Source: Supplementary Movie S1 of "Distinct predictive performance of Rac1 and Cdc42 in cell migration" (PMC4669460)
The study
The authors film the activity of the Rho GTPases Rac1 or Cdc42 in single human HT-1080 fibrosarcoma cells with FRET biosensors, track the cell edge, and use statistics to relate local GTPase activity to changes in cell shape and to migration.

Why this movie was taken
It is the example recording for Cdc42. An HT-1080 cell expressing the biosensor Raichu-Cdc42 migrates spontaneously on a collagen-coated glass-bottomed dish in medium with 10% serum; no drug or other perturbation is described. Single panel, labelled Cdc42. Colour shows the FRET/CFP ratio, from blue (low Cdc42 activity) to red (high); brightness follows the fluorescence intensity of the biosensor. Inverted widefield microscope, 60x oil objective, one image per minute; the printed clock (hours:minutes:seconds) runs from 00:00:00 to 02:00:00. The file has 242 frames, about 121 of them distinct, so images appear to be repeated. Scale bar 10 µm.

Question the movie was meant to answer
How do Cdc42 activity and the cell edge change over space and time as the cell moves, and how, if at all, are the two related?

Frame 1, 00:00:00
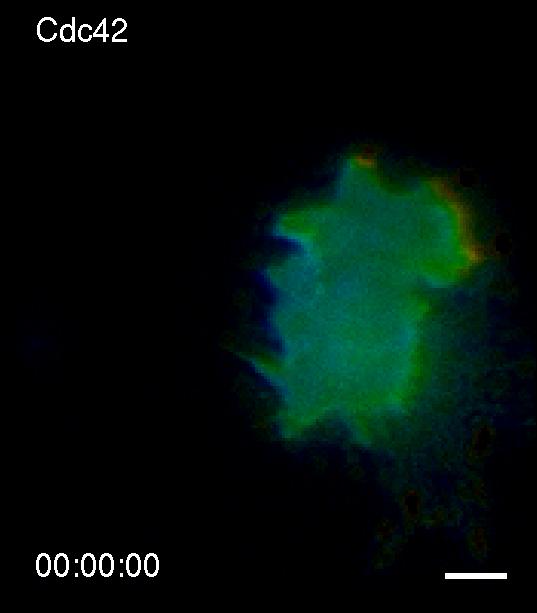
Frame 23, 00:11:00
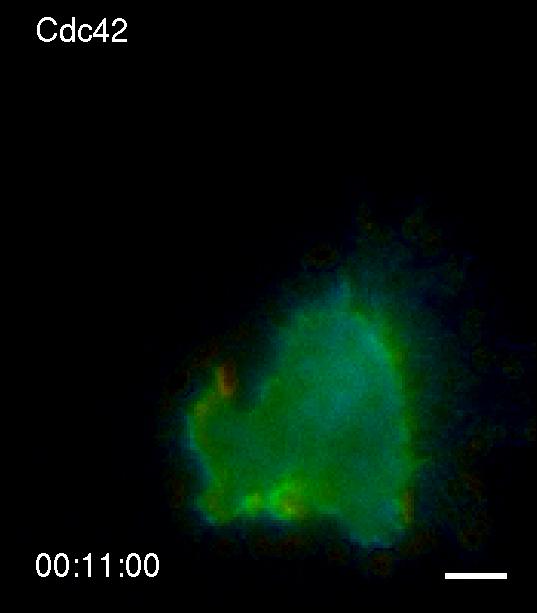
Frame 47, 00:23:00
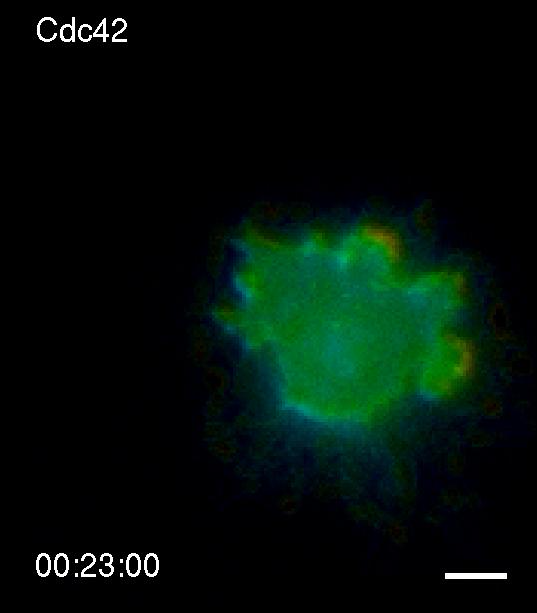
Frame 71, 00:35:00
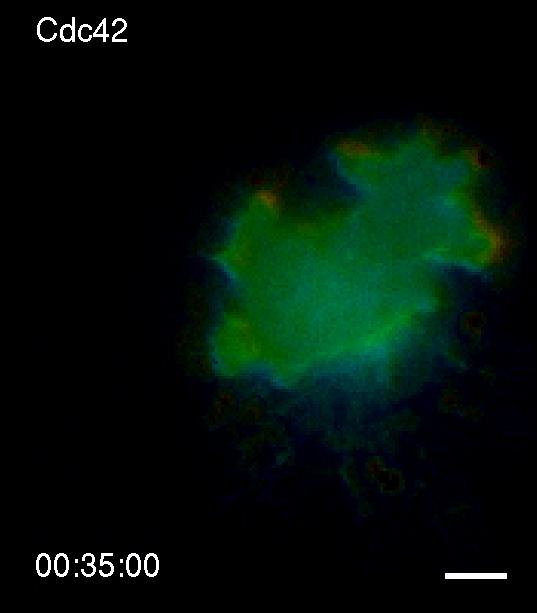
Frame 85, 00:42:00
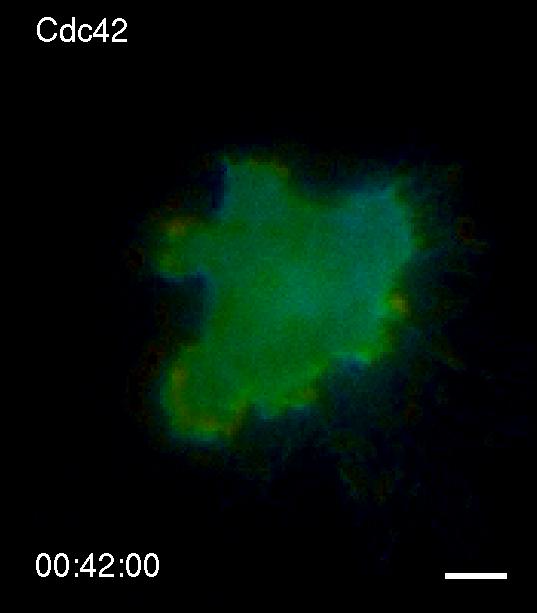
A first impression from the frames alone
The front may seesaw along one diagonal axis, with lower-left fronts recurring about every 15-20 minutes in the second hour. The notes describe many separate turns, but the contact sheets suggest an order to them. Lower-left or left fronts dominate at about 10, 42, 61, 77, 94-99 and 109-112 min. Upper or right fronts dominate at 0, 20-35, 52-56, 65-72, 87, 104 and 116-120 min. After about 56 min the lower-left returns are roughly 15-20 min apart. A seesaw between two poles would suggest delayed negative feedback or mutual inhibition between opposite edges (guess) rather than independent competition among lobes. Oscillating polarity is known from other confined or adherent cells. Timings are by eye, from one cell over few cycles. Some turns, such as the lower-right front at 47 min, leave the axis.

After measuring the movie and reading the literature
A cell's front returns every 17 minutes
In one migrating cancer cell the leading edge came back to the same side about every 17 minutes from 41 minutes onward, sometimes by travelling around the cell's edge and sometimes by flipping to and fro between opposite sides.

Two limits come first. This is one cell, and nothing was perturbed, so no cause is tested. The rhythm is also missing from the first hour taken alone.

Within those limits, the front does return on a schedule. I outlined the cell in all 121 distinct images and followed its centroid, the gain and loss at its edge, and the direction of its strongest Cdc42 colour. Motion toward the lower-left peaks six times, at 7.5, 41.5, 59.5, 76.5, 93.5 and 109.5 min. The last four gaps are 18, 17, 17 and 16 min; the first is 34 min, which might be a missed beat. A 17-min peak holds three quarters of the power along the main axis, against one third in simulated persistent walks (p below 0.01 for five segmentations). Cdc42 colour, measured inside the cell, has the same period, and the background does not move.

A fixed seesaw does not describe the film. From 38 to 76 min the front travels counterclockwise round the edge for two turns. The lower-right front at 47 min, which the reader took as an exception, lies on that circuit. From about 76 to 103 min the cell goes to and fro along the diagonal; then it turns again. These routes are what this cell did. Whether they are separate regimes is not shown: surrogates with the same rhythm but random phases turn as far in 28-46% of runs, and change route as much in 12-24%. One noisy elliptical oscillation would explain the film about as well.

The Rac1 cell in the other movie has no rhythm. It migrates persistently, so it is a contrast. The paper's curves for 11 Cdc42 cells show strong side lobes only for the example cell in Fig 1f, with weaker ones in a few others in Fig 2c.

The source paper contains most of this. It describes random cells moving back and forth with protrusion spreading sideways in a wave. For this cell it plots evenly spaced tilted stripes, side lobes near 16 min and, in Fig 4c, an angle trace that climbs, swings and climbs, as mine does. It gives no period and does not remark on the change of route.

The nearest outside result is Dictyostelium, which shows rotation, oscillation and changes between them with 2.5-3.5 min periods. What is left as new is a slower instance in one human cancer cell, with Cdc42 following it. Feedback or mutual inhibition would fit but remains a guess.

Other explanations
1. Pure two-pole seesaw (first reader). For: 76-103 min; second-hour axis ratio 0.05. Against: two one-way turns at 38-76 min. Likelihood 0.1 for the whole film.
2. One noisy two-component oscillation whose phase difference wanders, so that turns and seesaws both occur by chance. For: random-phase surrogates turn as far in 28-46% of runs and change mode as much in 12-24%. Against: nothing decisive. Likelihood about 0.5; it keeps the rhythm and removes the two regimes.
3. Persistent random walk or independent lobes that only look rhythmic. For: short record, no rhythm in the first hour, several lobes at once. Against: VAR(1) p = 0.0015-0.0065. Likelihood 0.12.
4. Stage, focus or outline artefact. Against: fixed background, same result across thresholds and in within-cell Cdc42 colour. Likelihood 0.02.
5. Substrate or old-track bias setting the preferred axis; lower edge hue at lower-left throughout may also be a ratio offset. Cannot be excluded for the axis; would not make the rhythm.
6. Adhesion/contractility delay, limited GTPase pool or an excitable wave: not separable here.

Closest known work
PMC4669460 (source, opened): same cell; wave and back-and-forth motion stated, rhythm plotted. Left over: the period in words and numbers, and the dated sequence of circling and seesaw.
PMC2581918 (Maeda 2008, passages opened), nearest outside paper: unstimulated Dictyostelium show elongation, rotation and oscillation by edge autocorrelation, period 2.5-3.5 min, and one cell followed for 3.3 h changes from rotation to oscillation. Same kind of behaviour; here a human fibrosarcoma cell, about 5-7 times slower, with a Cdc42 sensor. Left as new: only this slower instance.
PMC5436877 (Holmes 2017, passages opened): melanoma cells on post arrays are persistent, random or oscillatory with opposite lamellipodia out of phase; aligned substrate, PI3K readout, model.
PMC7153896 (passages opened): quasi-periodic pole-to-pole motion of MDA-MB-231 on microlanes; confined, reversal about 100 min.
PMC7380942 (passages opened): RhoGTPase waves, MDA-MB-231, movement cycle about 45 min.
PMC7929972 (search abstract only): spiral waves in GTPase models.
Kunida 2012 (HT-1080): not found in searches, not read; it could hold similar plots.

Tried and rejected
- Phase-randomised surrogates for the autocorrelation, as the first reader proposed: not used, since they preserve it; AR(1)/VAR(1) nulls used instead.
- One-way rotation as a proven regime: rejected. Whole film p = 0.2-0.4; best window p = 0.28-0.46 against random-phase surrogates.
- A proven change of mode: rejected, p = 0.05-0.24.
- A 17-min rhythm in the first hour: rejected.
- Stage drift and threshold error: rejected as causes. A few large shifts in a check probably come from the cell or faint debris in the fixed windows.
- My earlier statement that only the example cell has side lobes holds for strong lobes in Fig 1f; Fig 2c shows weaker ones in a few other cells.
- Cannot be run: more Cdc42 cells, longer films, ROCK/myosin inhibition.
- Method check: the same measures recover the persistent drift and single reversal visible in the Rac1 cell, with no rhythm.

